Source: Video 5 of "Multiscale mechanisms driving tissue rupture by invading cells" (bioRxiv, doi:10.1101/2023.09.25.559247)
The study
The authors place clusters (spheroids) of human ovarian adenocarcinoma cells (OVCA433) on a confluent monolayer of human ZT mesothelial cells, a culture model of ovarian tumour spread, and study how the two tissues interact.

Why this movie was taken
It compares mesothelial layers with altered adhesion or contractility. Six panels, each with one spheroid. Red is E-cadherin-tdTomato in the mesothelial cells, marking cell-cell contacts; the spheroid is not shown in red. The grey inset, top right of each panel, is brightfield of the spheroid. Top row, controls: control, control, mesothelium expressing α5 integrin-GFP (ITGA5 GFP). Bottom row, mesothelium treated: fibronectin-1 knockdown (siRNA), α5 integrin knockdown (siRNA), and α5 integrin-GFP fused to dominant-negative RhoA T19N, meant to lower RhoA activity at integrin sites. GFP is not displayed. Spinning-disk confocal, one frame every 3 min, printed clock 0 to 201 min. Scale bar length not stated. White arrowheads are author annotations.

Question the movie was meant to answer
Does changing fibronectin, α5 integrin or integrin-linked RhoA activity in the mesothelium alter how the layer behaves under a spheroid, and how do the panels compare over time?

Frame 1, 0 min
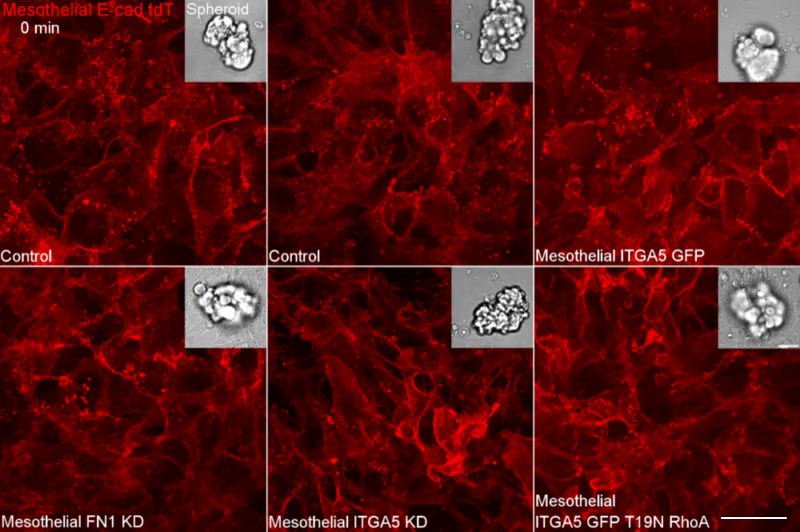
Mesothelial cells line the peritoneal cavity as a thin sheet, joined to each other by cadherin junctions and anchored by integrins to a matrix rich in fibronectin. α5 integrin, paired with β1, is the main fibronectin receptor; integrin adhesions can signal through RhoA to drive myosin contraction, which loads both matrix and junctions. In other ovarian cancer models, opening such a layer needs integrin contact with matrix and actomyosin force from the tumour cells (PMC8337086), and tumour cells also attach to mesothelium through α5β1 and fibronectin, with integrins of both tissues implicated (PMC10804625). Here the spheroid is unaltered and the mesothelium is changed: less fibronectin, less α5, or less RhoA activity at α5 sites. A difference could therefore come from the layer's own anchorage and tension or from a weaker tumour grip on it.

At time zero all six layers look continuous, with no clear hole under any spheroid. E-cadherin-tdTomato outlines irregular, overlapping cells and also sits in puncta, probably junctional clusters or vesicles. The junctions are not a neat polygonal mesh, so dark areas are probably often cell bodies with little reporter; a few near the borders of the α5-knockdown layer are already very weakly labelled, so darkness alone does not prove a gap. That layer also has a patch of strongly labelled, crowded cells, so each panel is best compared with its own start.

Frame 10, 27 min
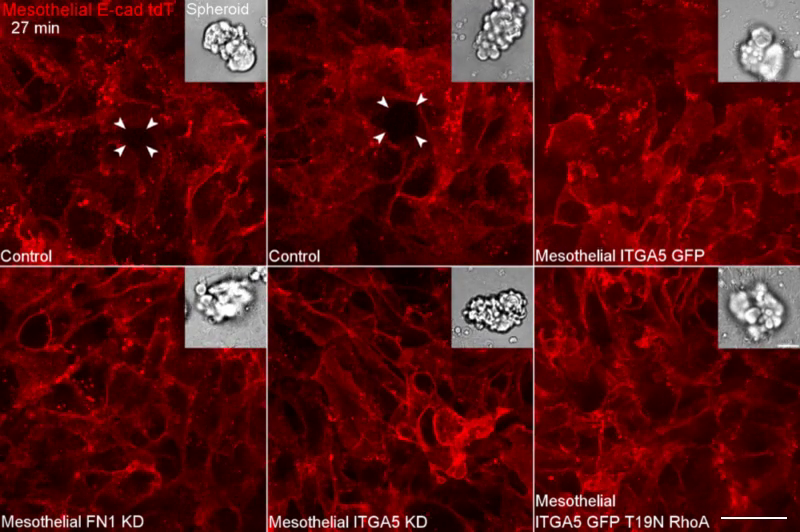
The two control mesothelial layers are now coming apart locally. In both, a small opening is present by 6 min and persists; the second control's widens steadily into a rounded, E-cadherin-free hole, while the first's stays smaller and less distinct. The neighbouring cells are probably retracting under contractile tension once contacts there give way, since a layer under tension would pull an opening round. The spheroids remain compact, so visible tumour spreading is not needed to start this. Local displacement of the layer out of the confocal plane by the spheroid could also contribute.

The α5 integrin-GFP layer shows no clear opening yet, although its cells shift and their outlines change. Neither do the α5-knockdown and T19N RhoA layers. The fibronectin-knockdown layer gains a dark oval with an E-cadherin-rich rim, which may be a cell outline rather than a gap. With one control-group layer also still closed, the treated layers' continuity is suggestive but not yet evidence of protection.

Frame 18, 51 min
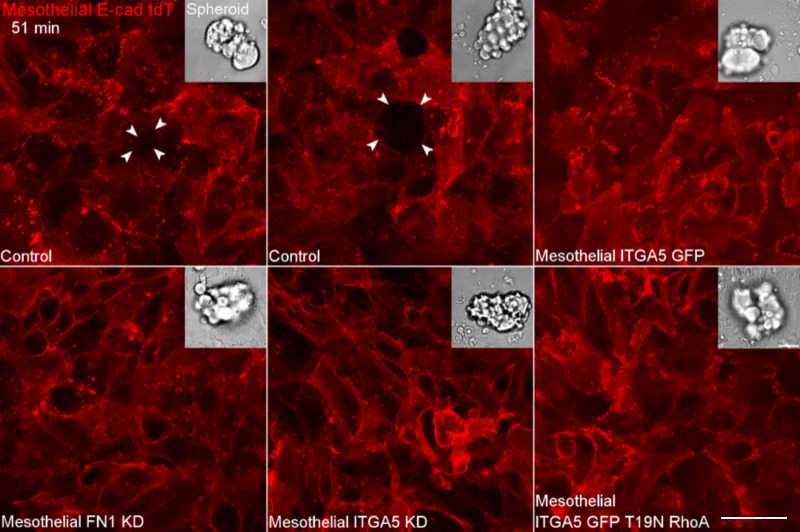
The second control layer is still losing cohesion: its first hole widens gradually, and a separate E-cadherin-poor opening appears abruptly at 30 min and enlarges through 51 min. A rim of E-cadherin-labelled cells still separates the two, so failure seems to start at several weak points, probably where junctions or matrix anchorage can no longer bear the contractile load. The first control's opening persists but does not grow, and may even narrow, so rupture does not guarantee steady expansion; neighbours may be resisting or partly re-covering it.

In the fibronectin-knockdown layer, the rimmed oval noted earlier was probably a mitotic cell, not a gap: its outline pinches by 48 min and becomes two smaller rings by 51 min, as expected of cytokinesis. A new dark patch bordered by puncta there remains ambiguous. The α5-GFP, α5-knockdown and T19N RhoA layers remodel without a clear lasting hole. The α5-GFP layer's spheroid shifts its lobes, but that layer stays closed.

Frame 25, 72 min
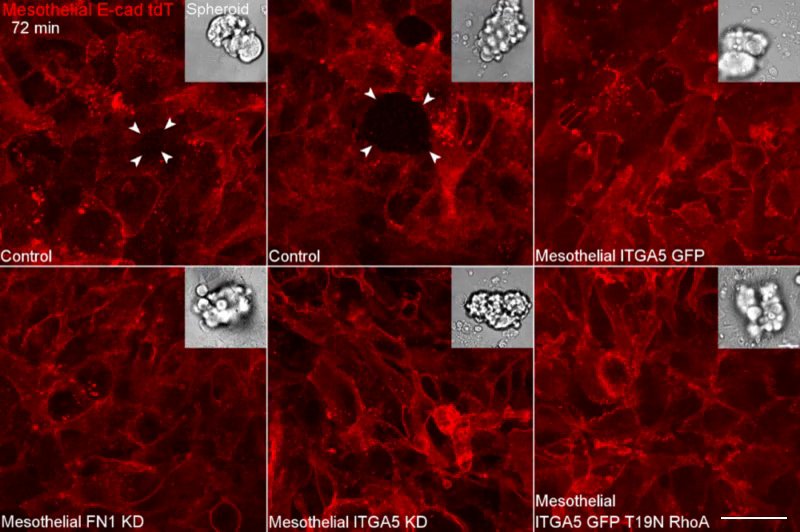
The second control layer keeps opening: its main hole widens gradually rather than in one sudden tear, and its area grows by about three quarters between 51 and 72 min. Retraction is uneven. Most of the gain comes on one side and along the end nearer the second hole, while the flank beside crowded, E-cadherin-rich cells moves little. Cells there may be better anchored or better coupled, or the load may simply be uneven. A smooth, convex outline still fits bordering cells being pulled back under tension, and the spheroid stays compact, so it shows no obvious spreading to match this growth. The second hole also widens, still behind a remaining bridge of cells.

The first control's opening shifts slightly with the layer but stays small and faint. The fibronectin-knockdown layer's dark patch does not expand. In the α5-knockdown layer, crowded cells rearrange around a dark slit, and in the T19N RhoA layer a rounded E-cadherin outline appears by about 60 min; either could be a cell body, so neither is a clear hole. The α5-GFP layer remains closed.

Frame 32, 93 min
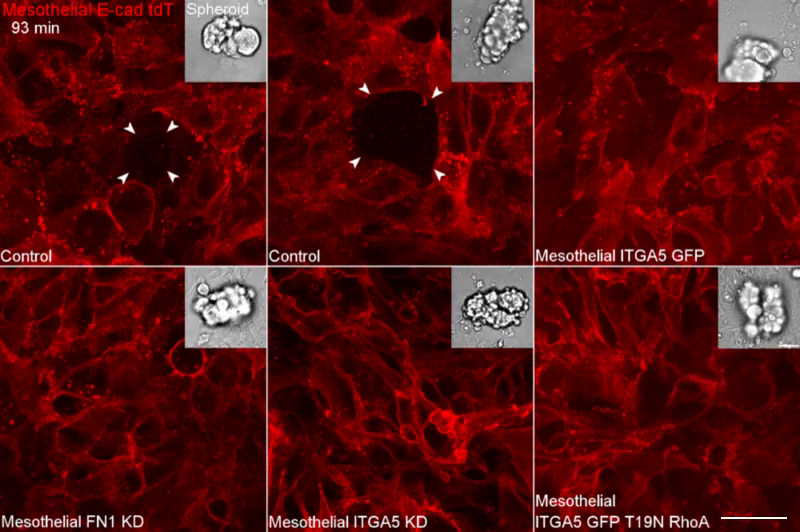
Both control mesothelial layers are now losing cohesion. The first control's opening, small and nearly static for over an hour, starts to enlarge after about 78 min and becomes a broader E-cadherin-poor area, so its earlier arrest was a delay rather than lasting resistance. As this happens a cell at its border becomes a compact pear shape with a sharp E-cadherin outline. It is probably drawing in and loosening from its neighbours, either under contraction or to enter division.

The second control's main hole keeps widening, now mostly at the end away from the second hole, while the crowded flank and the one opposite each draw back only slightly. Its margin is straighter and more angular, as if cells stretched between fixed anchor points are carrying the load. The neighbouring hole narrows, so openings in one layer need not grow together.

The treated layers still show no sustained opening. The fibronectin-knockdown patch shrinks, and another cell there rounds up between 78 and 81 min with a complete E-cadherin rim, probably for mitosis; the T19N RhoA ring is lost, favouring a cell outline over a hole. The α5-knockdown slit reshapes among crowded cells. The α5-GFP layer, less sharply focused, has no clear hole.

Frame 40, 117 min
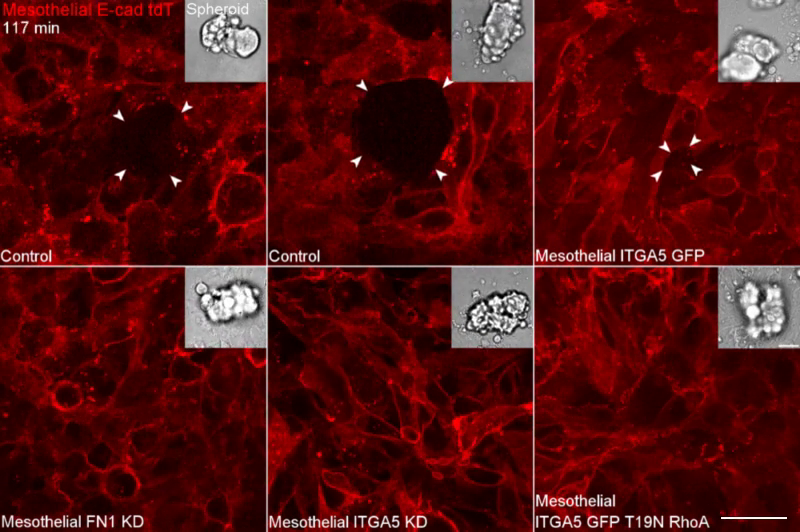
All three control-group layers now show an opening. In the α5 integrin-GFP layer a small E-cadherin-poor gap, marked from 96 min, persists beside an elongated cell and widens slightly, so that layer was slow to open rather than resistant.

In the second control, the crowded flank that had moved little now yields: the margin bows outward and the hole becomes rounder. Cells there reorganise into long strands with E-cadherin puncta at the edge, probably because their anchorage or coupling gave way. The separate second hole has nearly tripled since 93 min, and the labelled bridge still divides the two. The first control's opening also broadens. The pear-shaped cell beside it divides: it pinches at 108 min, two rounded cells sit side by side at 111, and they flatten by 117. Its compact outline was therefore mitotic, and a cell at a failing margin can still complete division.

In the fibronectin-knockdown layer, the cell that rounded at 81 min likewise splits in two between 108 and 111 min. The α5-knockdown layer's crowded cells loosen into strands while its dark slit becomes a wedge and persists; the spheroid there shifts after 108 min. The T19N RhoA layer remodels. None of these layers shows a clear, growing hole.

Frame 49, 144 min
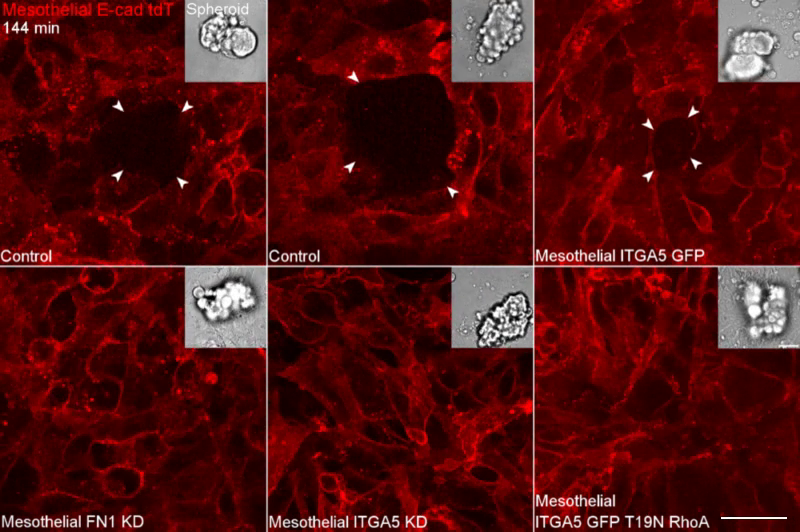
The α5 integrin-GFP mesothelium now opens clearly. Its gap stays small until about 126 min, then widens steadily into a rounded hole. A thin E-cadherin-labelled edge, continuous with a long taut-looking process, bounds one side while cells opposite draw back. This probably reflects contractile retraction after local contacts failed, so the delay lay in starting the opening, not in an inability to expand it.

The first control's opening also broadens. Beside it a second cell divides: it is round with a strong E-cadherin rim from 117 to 135 min, widens at 138, and by 141 is two cells with a cleft between them; by 144 their rims are folded and a new contact is forming. The second control's hole is not slowing much: it gains almost a third in area and becomes squarer, so contractile pull still exceeds anchorage around its rim. Its second hole is still open, partly beyond the edge of view.

The fibronectin-knockdown, α5-knockdown and T19N RhoA layers keep rearranging without a clear growing hole. The contrast is consistent with opening needing fibronectin–α5 adhesion, whether to matrix or to the tumour cells, and RhoA-driven tension, though the α5-knockdown spheroid is drifting, and each condition is a single panel.

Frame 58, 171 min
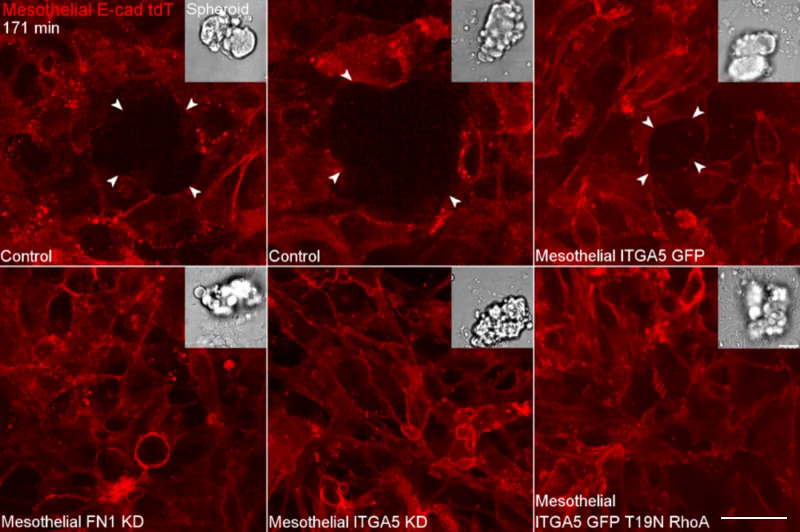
The control mesothelium keeps retracting, and in the second control a discrete local failure adds to the gradual pull. At 153 min a faint E-cadherin-edged pocket lies against the hole's margin; by 156 min its boundary is lost and the dark area is continuous, probably because a thin bridge or marginal cell lost its contacts. A strongly labelled cell bulges into the hole from its upper edge, and by 171 min the labelled layer beside that cell fades, so the rim cells do not act as one ring.

The first control's opening enlarges and gains a clearer margin. Beside it, the contacts around the newly divided cells straighten and lengthen, as junctions do when they mature or are stretched. The α5 integrin-GFP hole widens, and from 153 min a jagged area on its far side becomes as E-cadherin-poor as the hole, separated only by a thin labelled hook.

The fibronectin-knockdown layer is less quiet. One cell divides at 150–153 min, another rounds up by 156 and stays round, and a neighbour crumples into a bright mass. From about 153 min a small jagged E-cadherin-poor patch crossed by thin strands grows there, possibly a gap held by junctional bridges. The α5-knockdown and T19N RhoA layers show no clear growing gap.

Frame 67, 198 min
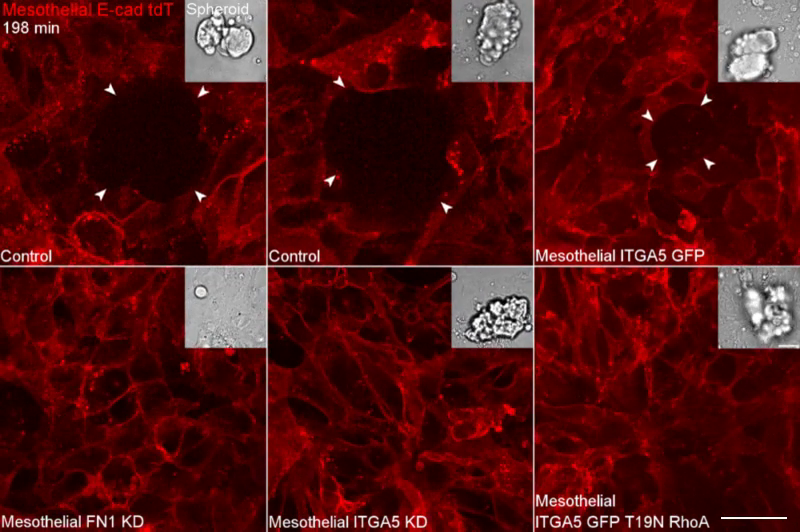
The fibronectin-depleted mesothelium loses its spheroid: the cluster is in place at 177 min, at the edge of view at 180 and gone by 183, leaving one round cell behind. So abrupt an exit suggests weak attachment, plausibly because less fibronectin was available to tumour-cell integrins, though fluid flow could contribute. The jagged E-cadherin-poor patch there peaks at about 177 min and is smaller by over a third at 183, as if load on it fell when the spheroid left; later frames no longer test this layer. The rounded cell was indeed mitotic: it elongates at 180 min, is two daughters by 183 with an E-cadherin-rich contact by 186, and these flatten by 198.

The first control's hole grows by about half and rounds. The second's main hole reaches a plateau, but a dark channel opens upward beside the strongly labelled cell by 177 min, toward another small gap, and a thin E-cadherin line spans its mouth by 195. The α5 integrin-GFP hole changes little, while a second dark oval opens by 183 min between the taut process and a strongly labelled cell; it is as dark as the hole, so probably a second gap. The α5-knockdown and T19N RhoA layers, with spheroids still present, show no clear growing hole.

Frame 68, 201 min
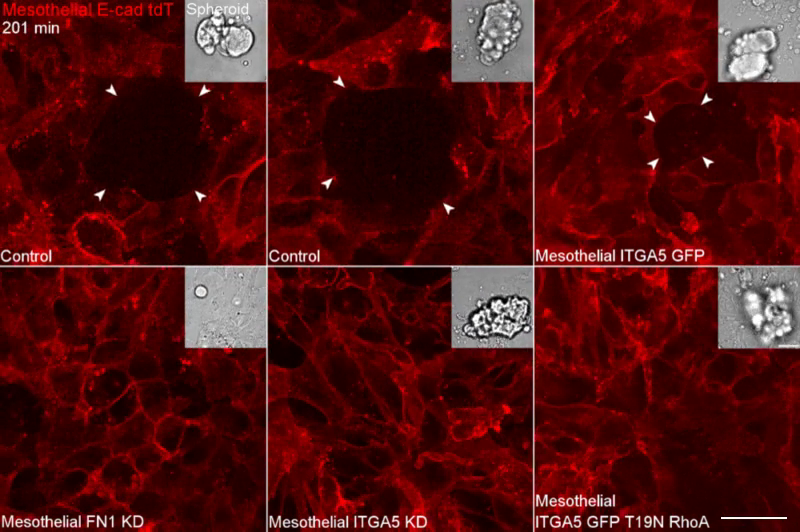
The mesothelial layers hold their states over these last three minutes, with no change beyond small shifts in junctional outlines. The three control-group holes keep their size and rounded margins, but so short an interval cannot show whether contractile pull and anchorage are balanced. The second dark oval in the α5 integrin-GFP layer persists beside its strongly labelled cell, having been there since about 183 min, so it is probably a second gap rather than a passing change in labelling.

The α5-knockdown and T19N RhoA layers end without a clear hole. The fibronectin-knockdown layer, now without its spheroid, keeps only its small jagged patch. The best-matched comparison is α5-GFP with and without T19N RhoA: extra α5 alone did not prevent opening, so reduced RhoA activity at integrin sites may have done, perhaps by lowering tension. That fits a mesothelium that helps tear itself open through fibronectin, α5 and contractility, but less fibronectin or α5 could equally weaken the tumour cells' grip. Controls began opening anywhere from 6 to 96 min, so single panels could also reflect delay.

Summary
Mesothelial cells hold their sheet together with cadherin junctions and anchor it through integrins to fibronectin-containing matrix. RhoA-driven myosin tension can load both. Under a spheroid, the control-group layers lost local continuity. The second control opened by 6 min and gained a separate hole at 30 min that stayed open, later partly out of view. Its main hole grew at a fairly steady rate, lost a marginal pocket at 153–156 min and reached a plateau near the end. The first control opened early, stalled, then expanded after about 78 min and was still growing at 198 min; two cells beside it divided, at 111 and 141 min. The α5 integrin-GFP layer had a small gap from 96 min that widened after about 126 min, stayed smallest, and gained a probable second gap by 183 min. Gradual expansion and rounded margins suggest contractile retraction after local contacts failed, although force was not measured. Spheroids stayed compact without obvious spreading. The α5-knockdown and T19N RhoA layers remodelled without a clear growing hole through 201 min. The fibronectin-knockdown layer divided repeatedly, formed only a small strand-crossed patch, and lost its spheroid between 177 and 183 min.

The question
The movie answers partly. All three control-group layers formed large holes and no treated layer did, as the 117, 171 and 201 min frames show against 0 min. This supports a role for mesothelial fibronectin, α5 integrin and integrin-linked RhoA activity in opening, either through the layer's own anchorage and tension or through its adhesion to tumour cells, which is α5β1- and fibronectin-dependent in another model (PMC10804625). The α5-GFP versus T19N RhoA pair is the closest match. The paper's Video 6 follows what appears to be the same α5-GFP layer to 297 min, where its hole keeps growing, and a different T19N RhoA layer that shows no clear hole by then, which makes a short delay less likely for T19N. However, each treatment has one panel here, onset in controls varied from about 6 to 96 min, the fibronectin-knockdown spheroid left and the α5-knockdown spheroid drifted. For the knockdowns, delay cannot be separated from prevention. Knockdown efficiency, RhoA activity and tension are not shown.

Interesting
First, opening has separable start and growth phases: two control-group layers kept their gaps small for 30 min or more before expanding. This could mean that losing a contact is rate-limiting and distinct from retraction. I am moderately sure of the lag, less of the cause. Imaging myosin and α5, with laser cuts made in control and T19N RhoA layers, would test whether T19N blocks initiation or expansion.

Second, the first control's hole began to expand as a cell on its border drew in before dividing. Mitotic rounding may loosen a margin already under load. It is not sufficient, because at least four cells divided in the fibronectin-knockdown layer without a large hole. I am sure of the divisions, not of the link. Blocking mitotic entry and comparing expansion would test it.

Third, the fibronectin-knockdown layer's small patch grew from about 153 to 177 min and shrank by over a third by 183, when its spheroid had gone. Tumour pull may have held it open, and low fibronectin may have let the tumour cells slip. This is one event, so confidence is low. Lifting spheroids off control and knockdown layers, with fibronectin added back, would test both.

